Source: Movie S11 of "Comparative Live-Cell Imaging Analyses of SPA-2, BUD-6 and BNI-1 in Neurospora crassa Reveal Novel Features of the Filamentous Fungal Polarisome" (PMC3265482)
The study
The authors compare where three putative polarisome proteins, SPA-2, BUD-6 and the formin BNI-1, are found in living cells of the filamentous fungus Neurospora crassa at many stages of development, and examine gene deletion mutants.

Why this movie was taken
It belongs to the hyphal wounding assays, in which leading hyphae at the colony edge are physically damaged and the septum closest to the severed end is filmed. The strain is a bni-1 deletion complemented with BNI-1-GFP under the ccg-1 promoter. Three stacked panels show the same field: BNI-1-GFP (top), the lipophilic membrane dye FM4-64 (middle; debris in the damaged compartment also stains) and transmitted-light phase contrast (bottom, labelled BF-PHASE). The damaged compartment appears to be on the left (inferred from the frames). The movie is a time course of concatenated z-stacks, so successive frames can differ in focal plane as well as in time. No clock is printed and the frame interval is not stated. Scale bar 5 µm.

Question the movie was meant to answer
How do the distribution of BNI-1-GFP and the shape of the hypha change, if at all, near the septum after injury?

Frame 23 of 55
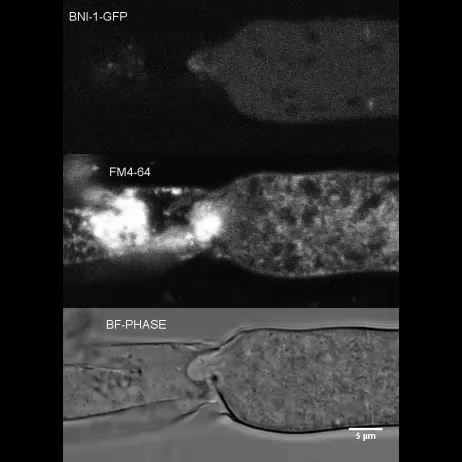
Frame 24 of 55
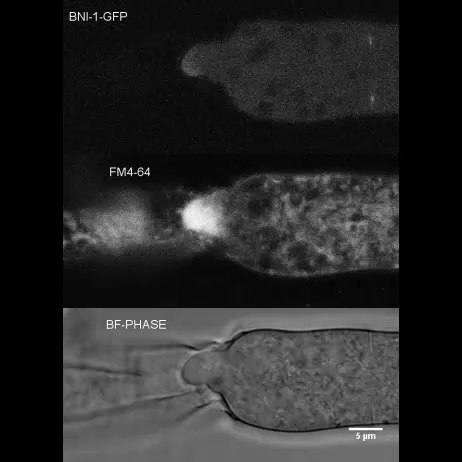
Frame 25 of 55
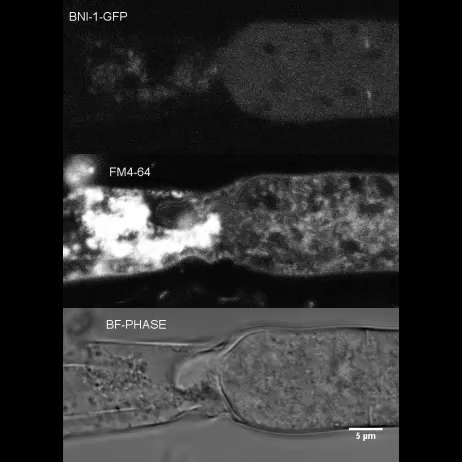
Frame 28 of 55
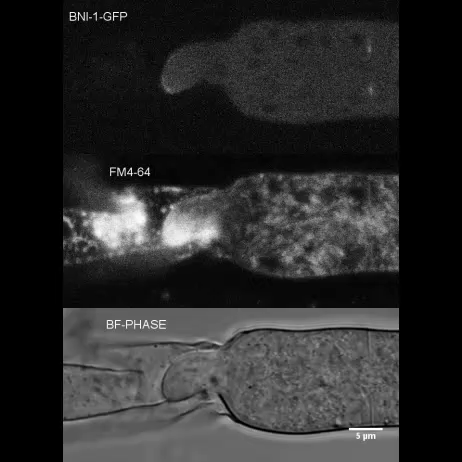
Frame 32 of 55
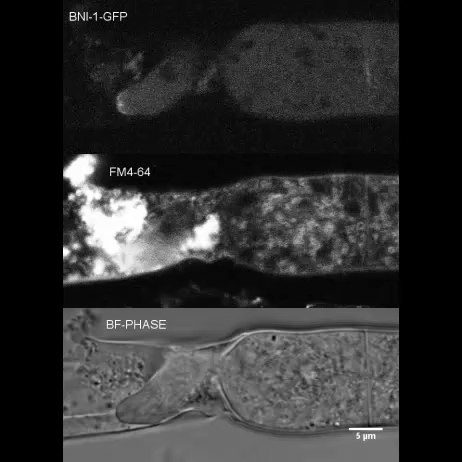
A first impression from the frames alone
The old septum opens on one side of its plugged pore while the other half stays as a stub. Seen: the bulge at 23-28 emerges next to the dark pore spot. The living neck then widens to roughly half the septum's width, while the spot stays at the neck's edge, attached to a persistent wall stub on the opposite side (33, 40, 44-51). Known: a septal pore is far narrower than this neck. Inference: the survivor does not squeeze through the pore. It probably digests, tears or stretches and folds away one half of the cross-wall. The one-sidedness is unexplained and could reflect where secretion was directed.

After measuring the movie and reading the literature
Regrowing hypha opens old cross-wall, here off-centre
In the one wounded fungal filament filmed here, the surviving cell regrew through a wide, off-centre hole in its old cross-wall and left the pore plug behind, but three other filmed filaments did not clearly show the same one-sidedness, and the authors already drew such an exit in their summary diagram.

The test that counts most came out against the wider claim: the strict one-sided opening is seen in 1 of 4 wounded septa. No movie labels septal wall, so how it opens is untested.

When a Neurospora hypha is cut, the nearest septum is plugged and the surviving compartment can send a new tip into the dead one. The first reader proposed that the tip opens one half of the cross-wall and leaves the plug on a stub of the other half.

In this movie the geometry is largely there. The septum is first a continuous arc on both sides of a dark central spot. After the bud appears, the upper arm drops to the level of cytoplasmic texture in mid and upper planes, while the lower arm in the same frames stays clear. The spot moves about 2 µm toward the wound as the septum bows, but under 1 µm sideways, and the field does not drift. The neck is about 7 µm wide when first clear and about 8 µm later, opening within one stack interval, about 4 min by the paper's clock.

The wording was too strong. Deep planes keep a short upper stub, and in several planes the hole passes 1.5-2.3 µm beyond the spot on the stub side. It is an off-centre hole, not loss of one clean half.

The other movies differ. S5 opens about 7 µm with stubs on both sides, somewhat more above the pore than below, and the dark spots end at the lower lip. S7 opens about 3.7 µm with both stubs, centred on the SPA-2 spot that marked the plug. S6 is central with the spot in the middle, and its hole could not be sized.

I favour a breach of septal wall around and next to the pore, with variable offset. A widened pore with its plug left at one lip is a close rival that these data do not separate. In S7 the segment that later opens first bulges as a blister, which would suit stretching, but a new tip wall would look alike. Whether secretion was biased to one side cannot be told.

The authors write that the plug is pushed aside or stays, print a phase image of this septum and draw the exit with the Woronin body left on one stub. New here are only the width and speed in one septum and the spread over four. I found no passage in the paper on wall removal. Of the other papers opened, PMC12387980 is nearest and concerns endocytosis.

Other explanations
1. The pore itself is widened and the plug is left hinged at, or pushed to, one lip (35%). For: S5 spots shifted about 1.9 µm to the lower lip; S6 and S7 gaps are roughly centred on the pore or its proxy; a thin line joins spot and stub in S11; the paper says 'pushed aside'. Against: in S11 the spot kept its place along the septum. The two readings overlap, and these data do not separate them.
2. Squeezing through an unchanged pore (under 3% for S11): against, 7-8 µm neck and lost septal arm. Not excluded for S6, where the visible outlet is narrow.
3. Growth around the rim (under 3%): against, rim contour stays and an upper stub is seen in planes 32 and 37.
4. Focus artefact (under 5% for the gap): against, lower arm sharp in the same frames and GFP continuous through the gap. For: focal plane does exaggerate the one-sidedness.
5. Secretion aimed to one side: cannot tell; the BNI-1 cap in frames 5-17 looks roughly centred on the pore.

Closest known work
Nearest: PMC3265482 (source, opened): same event, plug fate stated, exit drawn in Fig 15E. Left as new: only the measured width (7-8 µm) and speed (within about 4 min) of the opening in this one septum, and the spread of off-centre position over 4 septa. PMC12387980 (opened, passages): N. crassa tip emerging from the plugged septum after cutting and growing inside the injured hypha; studies endocytic patches; no wall opening in the passages read. PMC5519613 (opened, passages): A. niger compartments resume growth by branching after the neighbour is cut; no septal wall detail. PMC10023807, PMC5745230 (search summaries only): pore plugging. Intrahyphal regrowth from plugged septa is recalled from older literature, not tested here.

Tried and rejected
My earlier count of 2 of 3 repeats is withdrawn: redone crops show stubs on both sides in S5 and S7, and the S7 gap is not off-centre by the SPA-2 proxy. Drift in S11: rejected. Repeated frames: harmless. Automatic spot detection fails in deep and out-of-focus planes. First S5 and S6 crops missed the septum. The S5 GFP half-max width was cut by the chosen window and was discarded. S6 ridge trace shows only one- or few-row breaks and is near continuous in frames 5, 9, 21 and 37, so its hole size is not measured. The S7 trace picks up the bud wall in 18-20 and its window misses upper rows in 36-39. SPA-2 peaks after frame 20 in S7 are weak and were not used.

